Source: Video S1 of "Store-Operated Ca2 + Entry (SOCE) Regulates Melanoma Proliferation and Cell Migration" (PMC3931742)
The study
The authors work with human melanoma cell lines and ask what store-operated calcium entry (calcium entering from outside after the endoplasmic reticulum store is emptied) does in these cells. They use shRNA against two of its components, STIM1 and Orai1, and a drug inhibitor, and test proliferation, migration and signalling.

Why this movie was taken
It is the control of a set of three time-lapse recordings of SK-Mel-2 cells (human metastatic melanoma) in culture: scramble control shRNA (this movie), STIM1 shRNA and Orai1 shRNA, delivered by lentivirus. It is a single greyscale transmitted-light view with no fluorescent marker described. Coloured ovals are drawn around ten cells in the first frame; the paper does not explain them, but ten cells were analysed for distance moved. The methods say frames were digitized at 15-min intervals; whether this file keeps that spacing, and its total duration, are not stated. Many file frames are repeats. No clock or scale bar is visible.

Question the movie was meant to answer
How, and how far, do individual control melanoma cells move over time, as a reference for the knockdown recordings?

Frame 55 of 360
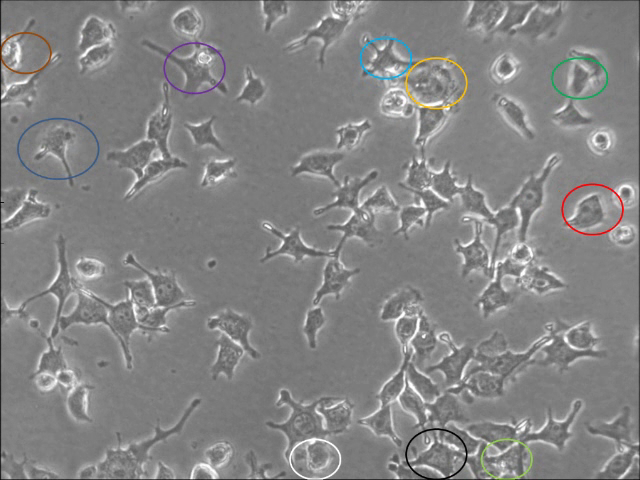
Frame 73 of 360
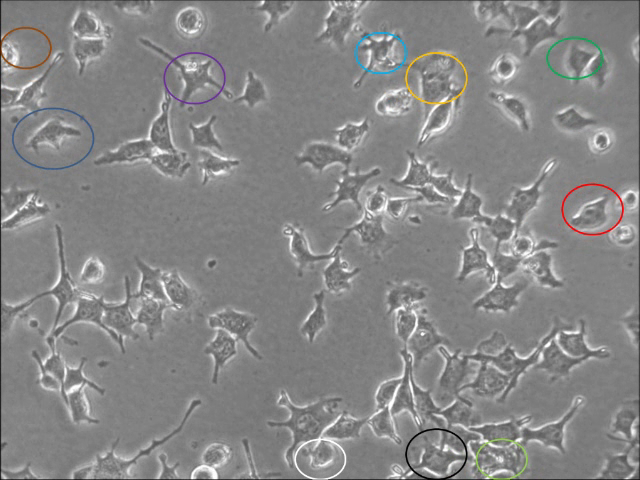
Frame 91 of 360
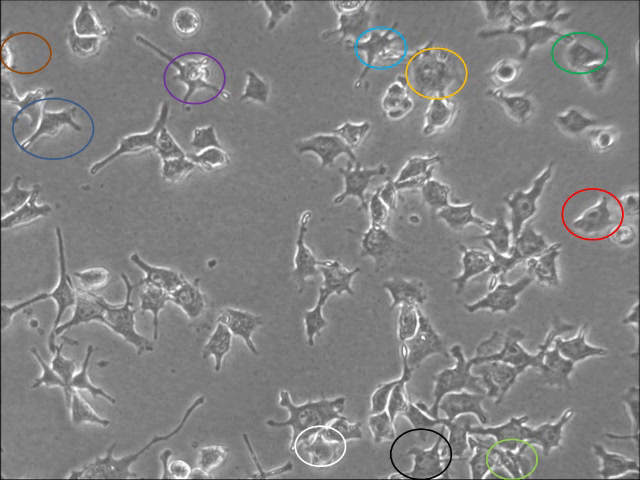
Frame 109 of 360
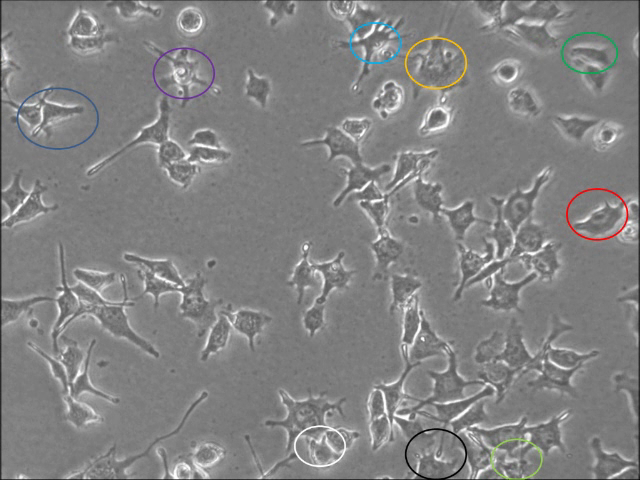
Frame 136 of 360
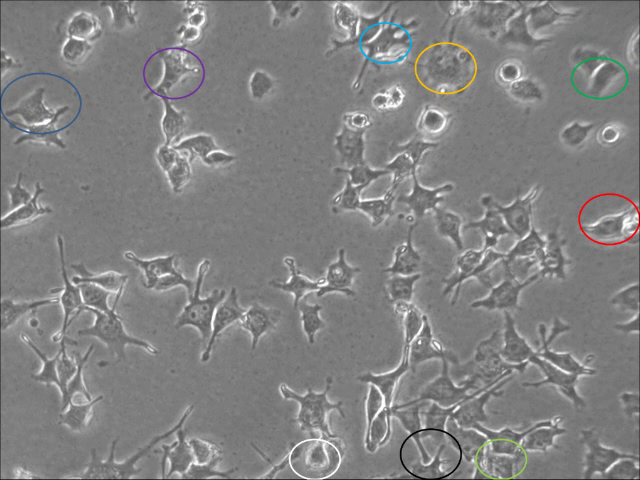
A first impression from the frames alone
An isolated, tail-less cell glides steadily in one direction for most of the movie, unlike the marked cells. Seen: from the time it parts from the cell beside it, this cell moves toward the lower right in small, nearly monotonic steps. By eye it covers roughly three of its own body lengths, while staying compact (triangle, oval, diamond) with only a brief thin arm around frames 101-122. The round cell close by hardly shifts, so field drift does not explain it. The notes describe movement as short, irregular stretch-and-release steps, and this cell was not among the ten marked. Inference: SK-Mel-2 controls may have a second, compact and persistent migration mode available when free of neighbours, and a sample rich in touching or branched cells could miss it. A second isolated compact cell at the upper left moved far less, so isolation alone may not be enough.

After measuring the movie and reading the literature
Straight-moving lone melanoma cell is not unusual
One unmarked melanoma cell really does creep in a nearly straight line for most of the film, but several other cells, including marked ones and ones touching neighbours, move as far and sometimes as straight, so it is not evidence of a separate way of moving.

First, what could not be tested: whether lone compact cells as a class are more persistent than joined ones. Too few cells stay apart in any of the three films. The limited comparison that could be run came out without a clear difference: 10 free windows from 2 cells against 45 joined windows from 6 cells gave 2.61 against 3.09 px per interval, and direction cosines of 0.63 against 0.53.

The cell is real and so is its journey. In the film's 39 different images, it crawls from (572,116) to (606,201) between frames 55 and about 334: 91 px net, about three body lengths, net-to-path 0.96 at every third image. An outline track of the second half agrees (0.91). Drift is near 1 px, and the round cell beside it stays within about 2 px.

The description needs trimming. The cell is attached to a marked neighbour until about frame 60 and touches the round cell at about frames 87-123; it is free in 22 of 37 images. Its path bends, and its speed about doubles after it leaves the round cell. Frames 145-153 repeat frames 118-126 and hide a missing time point, so naive tracking meets a false jump back and a double step.

The contrast with the marked cells fails. All 4 of 4 marked cells followed for 12 steps were straight (0.86-1.00), and the branched blue one moved 57 px against about 32-36 px for the target. Among 6 other control cells tracked for long, 2 matched its distance, both joined to others. Compact shape does not predict persistence: control cell A, also compact, is slow while free.

Three things speak the other way. The target is the straightest of 7 long control tracks. It is itself faster and straighter when free than when joined. And an Orai1-knockdown cell, a compact crescent, runs 59 px in 10 steps after parting from a neighbour. But both were picked for looking straight, and only 2 of 5 lone cells examined behaved so.

The best reading is the straight end of ordinary crawling. Release from contact remains possible but rests on two events; the cause is untested.

The paper gives only mean distance for ten cells per condition (Fig. 5D). That hand-picked subsets misjudge a population (PMC2858025) and that directionality is separate from distance (PMC3602596) are in print. The practical by-product is the spliced block.

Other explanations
1. Distinct compact persistent mode (first reader), about 7%. For: target, and the Orai1 crescent. Against: only 2 of 5 lone compact or spread cells examined did this; control cell A is slow and weakly directed while free (1.41 px/interval, cosine 0.22), a STIM1 cell had 0.41 net/path and an Orai1 spread cell did not move.
2. Contact release (contact inhibition of locomotion, or free space), about 12% as the main driver. For: target about doubles its speed after leaving the round cell; the Orai1 crescent moves off after parting from its neighbour. Against: 2 events chosen afterwards; O, D, A and F also speed up between frames 55 and 136.
3. Stage or medium drift: under 1%.
4. Frame artefact: the spliced block makes a false back-step and a false double step, not the net movement.
5. Wrong cell linked: excluded by checking 37 of 37 tracked images and contact sheets.

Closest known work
Nearest opened: PMC2858025 (passages): hand-picked 'representative' subsets of Panc-1 cells tended to overestimate population migration rates and observers disagreed on which cells to pick. Same: a marked sample may misrepresent a field. Differs: other cancer, speed rather than persistence.
PMC3602596 (passages): breast lines differ in directionality in 2D although distance and speed do not follow malignancy. Same: persistence is separate from distance. Differs: sheet velocimetry, not lone melanoma cells.
PMC10247798 (passages): single-cell motility of SK-MEL-28 and -29 by gold tracks. Same: melanoma single-cell motility. Differs: no time-resolved persistence in the passages read.
PMC8745078 (abstract only): persistent random walk as the core of individual and collective migration (endothelial cells).
PMC2927909 (abstract only): contact inhibition of locomotion; bears on rival 2.
Left as new: nothing biological; only the spliced block in this file. No SK-Mel-2 persistence study came up in six searches, which is not proof of absence.

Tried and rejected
First segmentation failed because the frame border made hole filling take the whole image; fixed in a check. Automatic linking of isolated components gave only 5 control tracks of 8 or more images, one of them the target. Template tracks K, B, G, M, N, P, R, S were lost, and L and C drifted after mid-movie; none was used as a long track. Coloured-oval centres were rejected: colours mixed and ovals are placed coarsely; marked cells were tracked directly after painting out the coloured lines, where purple and green were lost and excluded, and blue and cyan were used only for 12 steps. Automatic seeds passed the forward-backward check in 71 of 638 (control), 150 of 721 (STIM1) and 34 of 740 (Orai1), so rates are biased and some Orai1 tracks jumped cells, including possibly the 124 px one, no longer cited as evidence. Free/joined scoring by component area is crude and the free windows come from 2 cells.

